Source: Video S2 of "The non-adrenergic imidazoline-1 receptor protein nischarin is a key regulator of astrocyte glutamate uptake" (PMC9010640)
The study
The authors study Nischarin, a cytoplasmic protein that binds the N-terminus of the astrocyte glutamate transporter GLT-1, and test what it does to the transporter's trafficking, surface level and function in cultured cells and in knockout mice.

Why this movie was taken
It is one of a pair of live recordings, one under basal conditions and one with 100 µM glutamate; this file is probably the glutamate one, but no label in the frames confirms it. Rat astrocytes were transfected with GFP-Nischarin (green) and GLT-1a carrying an extracellular bungarotoxin-binding site, and plated on hippocampal neurons. Alexa 555-bungarotoxin (red), applied for 20 min at 37°C before imaging, labels GLT-1 that was at the cell surface; yellow is overlap. Single merged panel. The caption says time-lapse confocal; the main text says structured illumination. One image every 20 s, played at 10 frames per second; no clock. Scale bar 5 µm.

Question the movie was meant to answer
How are the surface-labelled GLT-1 and GFP-Nischarin signals distributed over time, and how do they relate to each other?

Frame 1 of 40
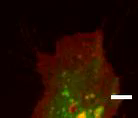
This astrocyte clears glutamate through GLT-1, a sodium-coupled transporter whose uptake capacity depends partly on how many copies sit in the plasma membrane. Astrocytes set that number by balancing delivery, lateral movement, endocytosis, recycling and degradation. Nischarin binds the transporter's cytoplasmic N-terminus and, from other work, carries a PX domain that binds phosphoinositides and helps place it on endosomes, so it could influence where internalized GLT-1 goes. Bungarotoxin tags only transporters exposed at the surface during labelling, and the tag should stay with them if they are internalized; the movie asks whether this cohort meets Nischarin, probably during glutamate exposure.

At the start, the cell holds much of its tagged GLT-1 across the thin, spread periphery, where the signal is diffuse and reaches the edge, as expected for plasma membrane. GFP-Nischarin is concentrated in the thicker interior, as a cytoplasmic haze plus puncta, and is sparse in the lamella. The two coincide in a pair of puncta and in larger bright clusters deeper in the cell, probably endosomes filled during the 20 min warm labelling. The overlap is partial: some Nischarin puncta carry little toxin, and one toxin-rich body has little Nischarin. Overlap at this resolution does not prove binding, and one frame cannot show movement.

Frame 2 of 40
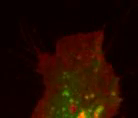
Over these 20 s the astrocyte keeps its tagged GLT-1 and Nischarin in largely the same compartments. The paired puncta carrying both proteins stay put, as does the neighbouring toxin-rich body, so these carriers are probably tethered or pausing rather than on a fast microtubule run. The spread periphery still holds diffuse GLT-1, with no visible loss from the surface.

A third punctum with both signals now shows near the cell's lateral edge. It was partly hidden by the scale bar and its rim was already visible, so it is not a new endocytic event. It does extend the first note: structures containing both proteins also occur close to the cell margin, where they could be early endosomes, although this movie has no endosome marker.

One deep cluster now resolves into a Nischarin-rich end and a GLT-1-rich end. That suggests adjoining compartments or subdomains, but the first frame was too coarse to show whether they separated.

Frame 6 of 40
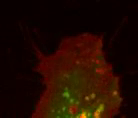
The astrocyte remodels its thin leading lamella over these 80 s while its interior stays almost steady. The two corners of the front withdraw, and the straight edge becomes a rounded one, about 0.6 µm farther back on average. A short strand that already stood ahead of one corner fades as that corner recedes. Two faint puncta in the lamella move inward together by about 1.1 µm, whereas the deeper pair carrying both proteins shifts by 0.3 µm or less, so this is not whole-cell drift. That fits actin retrograde flow dragging membrane-linked clusters or small endosomes, although slow motor transport is possible.

Nischarin fades in two places, a small cluster behind the lamella and a diffuse patch beside the lateral edge, while brighter Nischarin puncta persist. Its protein may have dispersed or left focus, and the coarse opening images may exaggerate the patch.

GLT-1 signal strengthens near the cell's lateral margin, but its blocky shape, typical of compression, makes new clustering uncertain. The rest of the lamella keeps its diffuse GLT-1, so broad internalization is not evident.

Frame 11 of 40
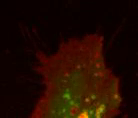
The astrocyte keeps withdrawing its leading lamella over these 100 s, and tagged GLT-1 puncta move inward with it. The front becomes notched as its middle and one shoulder pull back, fairly steadily, whereas the central lamellar punctum makes most of its move in the last 40 s, so punctum and edge are not rigidly coupled. The deeper puncta carrying both proteins shift the same way by less, roughly a third to half as far. The thin strands outside the cell stay where they are, so the interior itself is moving, under a faster peripheral flow. Retrograde actin flow or contraction probably drives this, though slow motor transport remains possible.

The dual-labelled punctum at the lateral margin, still at first, slides inward along the edge by about 0.9 µm in the last 60 s and keeps both signals.

The GLT-1 patches near that margin, doubtful earlier, now resolve into small spots that persist while moving inward, so at least some were real. They contain little Nischarin; whether they are endosomes or surface clusters is unresolved.

A faint spot at the border of the Nischarin-rich interior now appears as two, either separating or newly resolved. Diffuse lamellar GLT-1 remains.

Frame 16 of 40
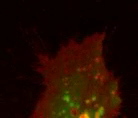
The astrocyte continues to carry GLT-1 puncta inward, and the carriers now behave differently from one another. The deep pair with both proteins moves about 0.3 µm, the interior Nischarin cluster and the central lamellar punctum about 0.65 µm each, and the foremost GLT-1 punctum about 1.2 µm. One GLT-1 spot beside the lateral margin jumps about 1.2 µm in the last 20 s and comes to abut a slower, paler punctum with some Nischarin signal. Uniform actin flow or whole-cell drift cannot explain that convergence; locally varying flow or motor transport could. Contact is not evidence of fusion.

The dual-labelled punctum at the lateral margin stays put until 40 s before the end, then signal appears about 1 µm nearer the front, where it sat earlier. A faint remnant stays behind, so one structure dimming as a neighbour brightens is as likely as forward transport.

The front draws to a point at one corner while the edge beside it recedes, probably contraction around an adhesion, and a long strand outside that flank shortens and breaks into beads. Diffuse GLT-1 persists, so wholesale internalization remains unsupported.

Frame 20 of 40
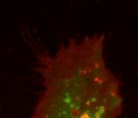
The astrocyte keeps withdrawing its lamella while the GLT-1 carriers near the margin move inward. The front becomes serrated and its pointed corner narrows to a spike. Thin curved strands outside one flank, there since the start, stay in place as the cell recedes, while the beaded strand at the other flank is reduced to a dot. They are probably retraction fibres still held by adhesions, and they carry tagged GLT-1. The foremost GLT-1 punctum travels about 1.3 µm, four times or more as far as the deep dual-labelled pair, mostly in one step 20 to 40 s before the end, so transport is intermittent.

The spot that had come to abut the paler punctum can no longer be separated from it. One frame shows an elongated, two-lobed shape, and then a single brighter spot remains, so three GLT-1 spots near the margin have become two. Fusion and close overlap would look alike. Both are GLT-1-rich with little Nischarin.

The lateral-margin punctum shifts from mixed signal to mostly GLT-1. Nischarin may have dissociated, although colour compression could exaggerate this. Diffuse lamellar GLT-1 persists.

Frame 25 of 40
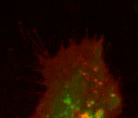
The astrocyte's front almost stops withdrawing over these 100 s, yet the foremost GLT-1 punctum keeps creeping inward by about 1 µm. Its movement is therefore not just passive recoil of the edge: actin could be flowing rearward while assembly at the front roughly balances it, or motors could be pulling slowly.

The punctum at the lateral margin dims briefly, then regains mixed signal progressively until the end. That weakens my suggestion that Nischarin dissociated; fluctuating association, overlap with the nearby Nischarin patch or colour compression would fit better. Of the two GLT-1 spots near the margin, the one formed from two spots dims again but does not resolve into its parts, and the separate neighbour draws slightly away from it. Fusion therefore stays possible, as does overlap or one component leaving focus.

Deeper in, the two dual-labelled puncta approach each other gradually, mostly in the last 60 s, without merging. The formerly Nischarin-rich one looks more mixed, possibly because it gained GLT-1. A faint mixed punctum between them and the margin spots, glimpsed earlier, brightens and persists. Diffuse lamellar GLT-1 remains.

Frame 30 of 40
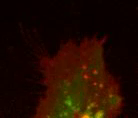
The astrocyte gathers tagged GLT-1 in its lamella into fewer, more distinct puncta while its front stops retreating. A faint GLT-1 patch sharpens into a compact spot, mostly in the last 60 s, and beside it a short chain of small spots becomes one brighter punctum by the end. Surface clusters or small endosomes could be coalescing, but structures rising into focus would look similar. Both remain GLT-1-rich with little Nischarin, so this gathering does not visibly require Nischarin enrichment.

The foremost lamellar punctum creeps inward by about 0.75 µm, somewhat farther than the interior Nischarin cluster at about 0.5 µm, so much of this movement is shared with the cell body. The two GLT-1 spots near the margin stay distinct. The deep dual-labelled pair becomes an elongated, dimmer structure whose two parts are hard to separate; close apposition is as likely as merging. The lateral-margin punctum dims but keeps both signals.

One shoulder of the front pushes forward again by almost 1 µm in the last 40 s, filling the gaps between its spikes and leaving a notch beside it, so protrusion has not stopped. The corner spike tilts outward. Diffuse lamellar GLT-1 persists.

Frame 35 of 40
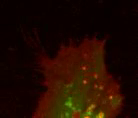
The astrocyte now moves its GLT-1 carriers inward at different rates, although they share the same lamella. Two GLT-1-rich puncta travel steadily over most of these 100 s, by about 1.2 and 0.9 µm. The foremost one, only a short distance ahead, moves about 0.25 µm, no farther than the interior Nischarin cluster, so its displacement may be just the shift of the cell body. That weakens my recent picture of one slow rearward flow moving all of them; locally varying actin coupling or motors pulling individual carriers would fit better. The travellers keep little Nischarin signal, so their movement does not visibly require its enrichment.

The lateral-margin punctum brightens within about 40 s and becomes relatively richer in GLT-1 without leaving its site. It may be gaining transporter or coming into focus. The deep elongated structure keeps both signals and is brighter again, so its earlier dimming was not lasting loss.

Part of the front retreats, undoing the recent advance of its shoulder and leaving short spikes. The corner spike thins late to a faint strand, probably as the lamella recedes from an adhesion that still holds. Diffuse lamellar GLT-1 persists.

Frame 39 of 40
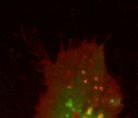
The astrocyte resumes withdrawing its lamella, losing area over these 80 s at least as fast as at the start of the recording. The front recedes by about 0.7 µm on average, leaving fine retraction fibres at the shoulder, while a thin tipped strand still joins the corner, as if adhesions hold while the lamella between them contracts. The interior Nischarin cluster barely moves, so this retreat is confined to the periphery.

The GLT-1 carriers exchange behaviours. The leading bright lamellar punctum moves inward by about 1 µm, about half of it in one step 20 to 40 s in, while the traveller behind it stalls after a slight outward shift, so the gap narrows by about a third. Intermittent coupling to actin flow or motors could explain this; a shift of the cell body cannot.

The lateral-margin punctum steps inward early and ends dimmer and relatively richer in Nischarin, so its recent GLT-1 gain did not last. Overlap with the adjoining Nischarin patch could contribute. The deep dual-labelled structure becomes compact only in the last 20 s, which could be its parts drawing together or a change in focus. Diffuse lamellar GLT-1 keeps its level: the tagged transporter neither visibly clears from the periphery nor uniformly gathers with Nischarin.

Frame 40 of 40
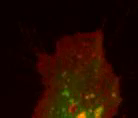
The astrocyte probably did not make this change in 20 s: the last frame looks like a return to the start of the recording, as close to the opening image as neighbouring images are to each other. The straight, two-cornered front, the dual-labelled pair, the toxin-rich body beside the deep clusters and the lateral-margin punctum all match. Meanwhile, the bright GLT-1 puncta vanish from the lamella together, and the front and the interior Nischarin cluster both sit more than 2.5 µm farther forward, with the distance between them hardly changed. Neither actin flow, motor transport, endocytosis nor refocusing readily explains such a coordinated reversal. I therefore do not read it as lamellar regrowth, GLT-1 recycling or Nischarin recruitment. The companion recording has a similar stray return to its opening image partway through.

If this is the starting state, comparison with frame 39 gives the net effect: the front and the interior both shift inward, and the lamella gains about five distinct, GLT-1-rich puncta with limited Nischarin, while diffuse GLT-1 persists. Nischarin and tagged GLT-1 meet mainly in deeper structures, probably endosomes. The movie does not establish that Nischarin drives trafficking or that glutamate caused these changes.

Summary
The astrocyte's uptake capacity depends partly on how much GLT-1 sits at its surface, and bungarotoxin follows only the cohort exposed during labelling. At 0 min, tagged GLT-1 lies diffusely across the lamella, while Nischarin is mostly interior. The two coincide in deeper puncta and clusters, probably endosomes filled during labelling. By about 3 min 20 s (frame 11), the front has withdrawn and GLT-1-rich puncta stand out in the lamella. By 6 min 20 s (frame 20), the edge is serrated; GLT-1-bearing strands outside it, present from the start, stay fixed. Retreat then pauses, with a brief local re-advance near frame 30, and resumes in the last 80 s (frames 35 to 39) at least as fast as at first. The front recedes about 2.8 µm in all, and the interior Nischarin cluster moves inward about 2.6 µm against the fixed strands, so the cell body itself shifts. Lamellar puncta travel farther, intermittently and at different rates. From frame 30 about five are distinct, and the deep dual-labelled pair has become one elongated structure. Diffuse lamellar GLT-1 keeps its level to 12 min 40 s (frame 39). Frame 40 is almost certainly a return to the opening state, so I exclude it from the biology.

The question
The movie answers this partly. Tagged GLT-1 occupies the lamella diffusely and also puncta; Nischarin occupies the interior haze and puncta. They overlap persistently in deep clusters and the paired puncta (frames 1, 11, 20, 35), and variably at the lateral margin. Overlap is selective: lamellar GLT-1 puncta carry little Nischarin (frames 20, 35), and one interior Nischarin cluster carries little GLT-1. Over time, GLT-1 becomes more punctate in the lamella without clearing from it or uniformly joining Nischarin. The companion recording also shows both proteins together in deep puncta, but its lamella fluctuates without net loss of area. With one recording per condition, conditions unconfirmed, no endosome marker and no surface-versus-internal test, the movie cannot show binding, internalization rate, a glutamate effect or Nischarin causing trafficking.

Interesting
1. GLT-1-rich, Nischarin-poor puncta creep inward, roughly 0.3 µm/min for the margin pair between frames 20 and 35, slightly more than half of it matched by the interior's own shift. GLT-1a nanoclusters lie beside cortical actin in other astrocytes (PMC10867268), so these could be actin-coupled surface clusters, or tethered endosomes before they acquire Nischarin. In cultured astrocytes 100 µM glutamate disperses GLT-1 clusters (PMC4915597), whereas these puncta sharpen; if glutamate was present, that favours endosomes. I am confident of the movement, not the identity. Test: a pH-sensitive surface GLT-1 tag, Rab5 and actin markers, and actin or microtubule drugs.

2. Nischarin puncta lie around part of the large toxin-rich body (frames 1, 11). In the companion recording a similar toxin-rich body has a clearer Nischarin rim throughout, so it might be a late endosome or lysosome with Nischarin on or beside its membrane. Confidence is moderate for the rim there, low here. Test: LAMP1 or Rab7, super-resolution, and a PX-domain mutant.

3. The lamella withdraws and grows spikes, probably GLT-1-bearing retraction fibres. In other cells, Nischarin binds integrin α5, inhibits migration and interacts with Rac1 and PAK1 (PMC5803897), so its overexpression might favour retraction; glutamate or light damage could too. The companion recording, also with GFP-Nischarin, does not retract overall, so Nischarin overexpression alone is not enough. Retraction is clear, its cause unknown. Test: GFP-only and knockout astrocytes, with and without glutamate, at matched light dose.

